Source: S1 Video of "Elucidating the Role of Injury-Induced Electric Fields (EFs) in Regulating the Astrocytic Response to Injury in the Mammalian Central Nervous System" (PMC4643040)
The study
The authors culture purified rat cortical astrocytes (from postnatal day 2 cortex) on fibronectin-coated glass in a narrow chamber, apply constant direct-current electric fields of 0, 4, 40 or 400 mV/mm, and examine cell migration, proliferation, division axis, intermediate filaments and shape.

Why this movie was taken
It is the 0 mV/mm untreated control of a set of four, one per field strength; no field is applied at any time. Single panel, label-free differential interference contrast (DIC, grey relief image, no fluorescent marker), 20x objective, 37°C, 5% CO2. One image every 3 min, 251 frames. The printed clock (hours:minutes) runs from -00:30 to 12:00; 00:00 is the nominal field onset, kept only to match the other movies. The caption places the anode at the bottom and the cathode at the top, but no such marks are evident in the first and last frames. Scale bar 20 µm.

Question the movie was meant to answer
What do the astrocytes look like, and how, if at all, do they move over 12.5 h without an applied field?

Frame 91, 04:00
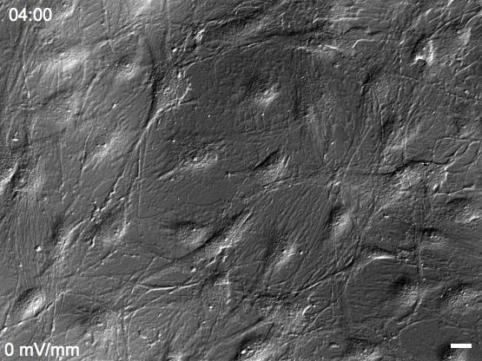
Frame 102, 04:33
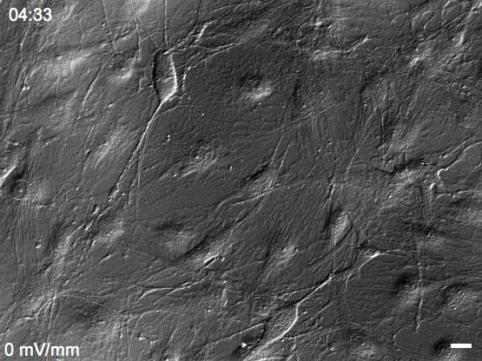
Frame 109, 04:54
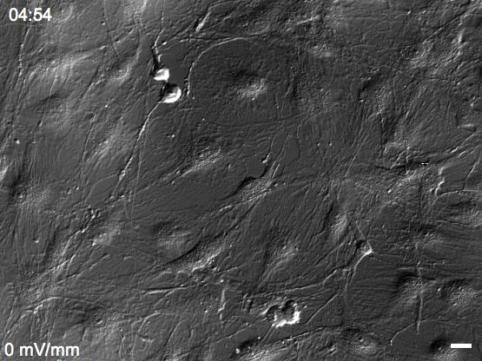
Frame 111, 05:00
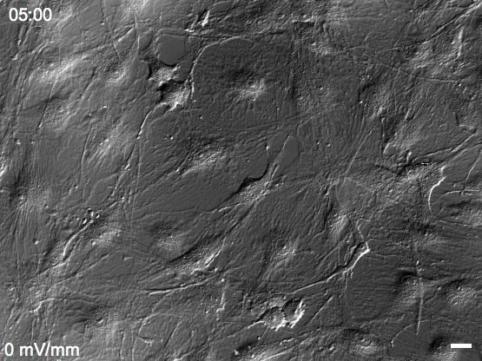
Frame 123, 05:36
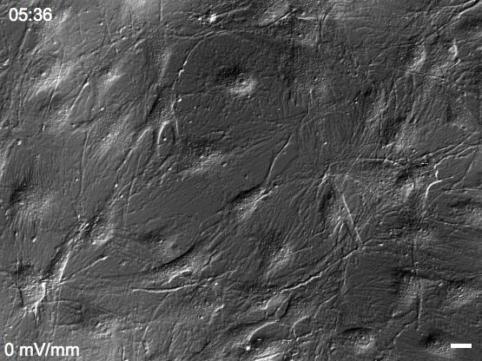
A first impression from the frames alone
A dividing astrocyte appears to keep a very long tail through mitosis, and one daughter seems to inherit it. Frames: the wedge gathers into an ovoid by frame 108, yet a continuous cord still runs from its lower pole to a granular knob. By eye against the scale bar the cord is well over 100 µm long. At frame 109 the lower daughter sits at the top of this cord, and it then shifts along it; the upper daughter does not. Established: rounded mitotic cells often keep retraction fibres, and radial glia can keep their long basal process through division and pass it on unequally. Inference: this postnatal astrocyte may retain a true process, not only short retraction fibres, giving its two daughters different polarity and adhesion. The cord could instead be a border between two neighbours that the mitotic cell merely touches.

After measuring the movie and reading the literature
Dividing astrocyte keeps a long arm through mitosis
One cultured rat astrocyte rounded up and divided while apparently keeping a thin arm about 80 µm long, which shrank a little, stopped with a swollen tip, and stayed with one of the two daughter cells; most other divisions seen did not do this.

Two limits come first. Whether the cord holds continuous cytoplasm, and whether it makes the daughters different, cannot be tested in label-free DIC. And the best candidate repeat, in the 4 mV/mm movie, failed the contrast test that the main event passed. The claim is therefore about one measured cell: 1 of 3 divisions in this movie and 1 of 38 viewed in all four.

Most attached cells pull in their extensions before dividing. In this untreated control one wedge-shaped astrocyte seems to do so only in part. Its lower end tapers into a process before rounding begins. As the body gathers up (f102-105) the tip withdraws by about 20 µm, swells into a bulb and stops; it stays 80-82 µm from the cell pole from f105 to f108, just before cleavage. In f103-110 the best path from pole to bulb is stronger than at least 97% of comparable paths elsewhere in the same frame, though its weakest stretch at f106 is matched by 9% of them. From f109 the lower daughter holds the process and its body slides along it. Drift is negligible.

The first reader was right that a long cord persists and goes with one daughter. But it is about 80 µm in metaphase, not well over 100, and the sister is not tail-less: she takes a shorter upper process.

A simultaneous mitotic cell shows complete retraction behind a similar bulb, which supports the bulb being a retracting tip. Against this, signal continues faintly beyond the bulb, so a border may share the line. In the 4 mV/mm movie a faint line with a stationary bulb is visible by eye but is no stronger than background paths. In the 40 mV/mm movie a lower process stays while the upper one retracts, but its far end merges with a possible neighbour. In the 400 mV/mm movie a lookalike is a neighbour's process. The remaining divisions viewed show no clear case.

The source paper scores only division axis; the passages read and Figs 3-9 do not report this. The nearest opened paper describes elongated endothelial and neural crest cells keeping processes in 'isomorphic' division (PMC7619237); respreading along retraction fibres is also known (PMC7614879). What is left is one example in a cultured postnatal astrocyte: real in the pixels, of a known kind, and of unknown frequency and consequence. Sparse membrane and microtubule labelling through mitosis would settle it.

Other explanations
(1) A bundle of ordinary retraction fibres with trapped cytoplasm beads, the daughter respreading along it: about 15%, and it grades into the favoured reading. For: thin thread at f105-108; respreading along retraction fibres is standard (PMC7614879). Against: it is already a process before rounding, and the bulb halts 80 µm away. Not separable in DIC. (2) Border between neighbours merely touched by the cell: about 7%. For: signal continues past the bulb and neighbour edges run nearby. Against: a static border would not shorten, bulb and stop in step with rounding. (3) Another cell's process touching the mitotic cell, as seen in S4: about 3%. Against: here the cord tapers out of the wedge from f91. (4) Drift, splice or focus artefact: under 1%. Separate question: cell identity is not shown in this movie; the paper gives >99% GFAP+ for the culture, so a rare other progenitor is possible.

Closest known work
Nearest: PMC7619237 (opened), 'isomorphic' division: elongated endothelial tip and trunk neural crest cells fail to retract long processes in mitosis and make unequal daughters. Same: a long, asymmetric cell with an unretracted process. Differs: their cells evade rounding and were measured with fate markers; their unmanipulated endothelial cells in 2D culture round up; ours rounds nearly fully with a thin process. PMC7614879 (opened): retraction fibres keep a memory of shape and guide respreading. PMC3179506 (opened at passages): dividing postnatal GFAP+ hippocampal progenitors whose daughters, one or both, bear a radial process; the passages read do not follow it through metaphase. Not opened, search hits only: PMC11098750, PMC7467727 (radial glia), PMC6104045 (NG2 glia). Radial glia keeping the basal process is established knowledge. Left as new: a single example in a cultured postnatal cortical astrocyte.

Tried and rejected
Granular clump as the cord's end (the bulb lies about 60 µm short of it). 'Upper daughter has no tail' (short upper process). S4 f102 as a repeat (neighbour's process). S2 f23 (runs along a cell-sheet edge, not counted). S2 f208 as a measured repeat (path test failed; kept only as probable by eye). A dependence on process length: dropped, as the in-movie contrast is one cell against one. Automated mitosis finding was too unspecific in S2-S4, so divisions were judged by eye. Sister size and the tip tracker after f109 were too noisy to use.

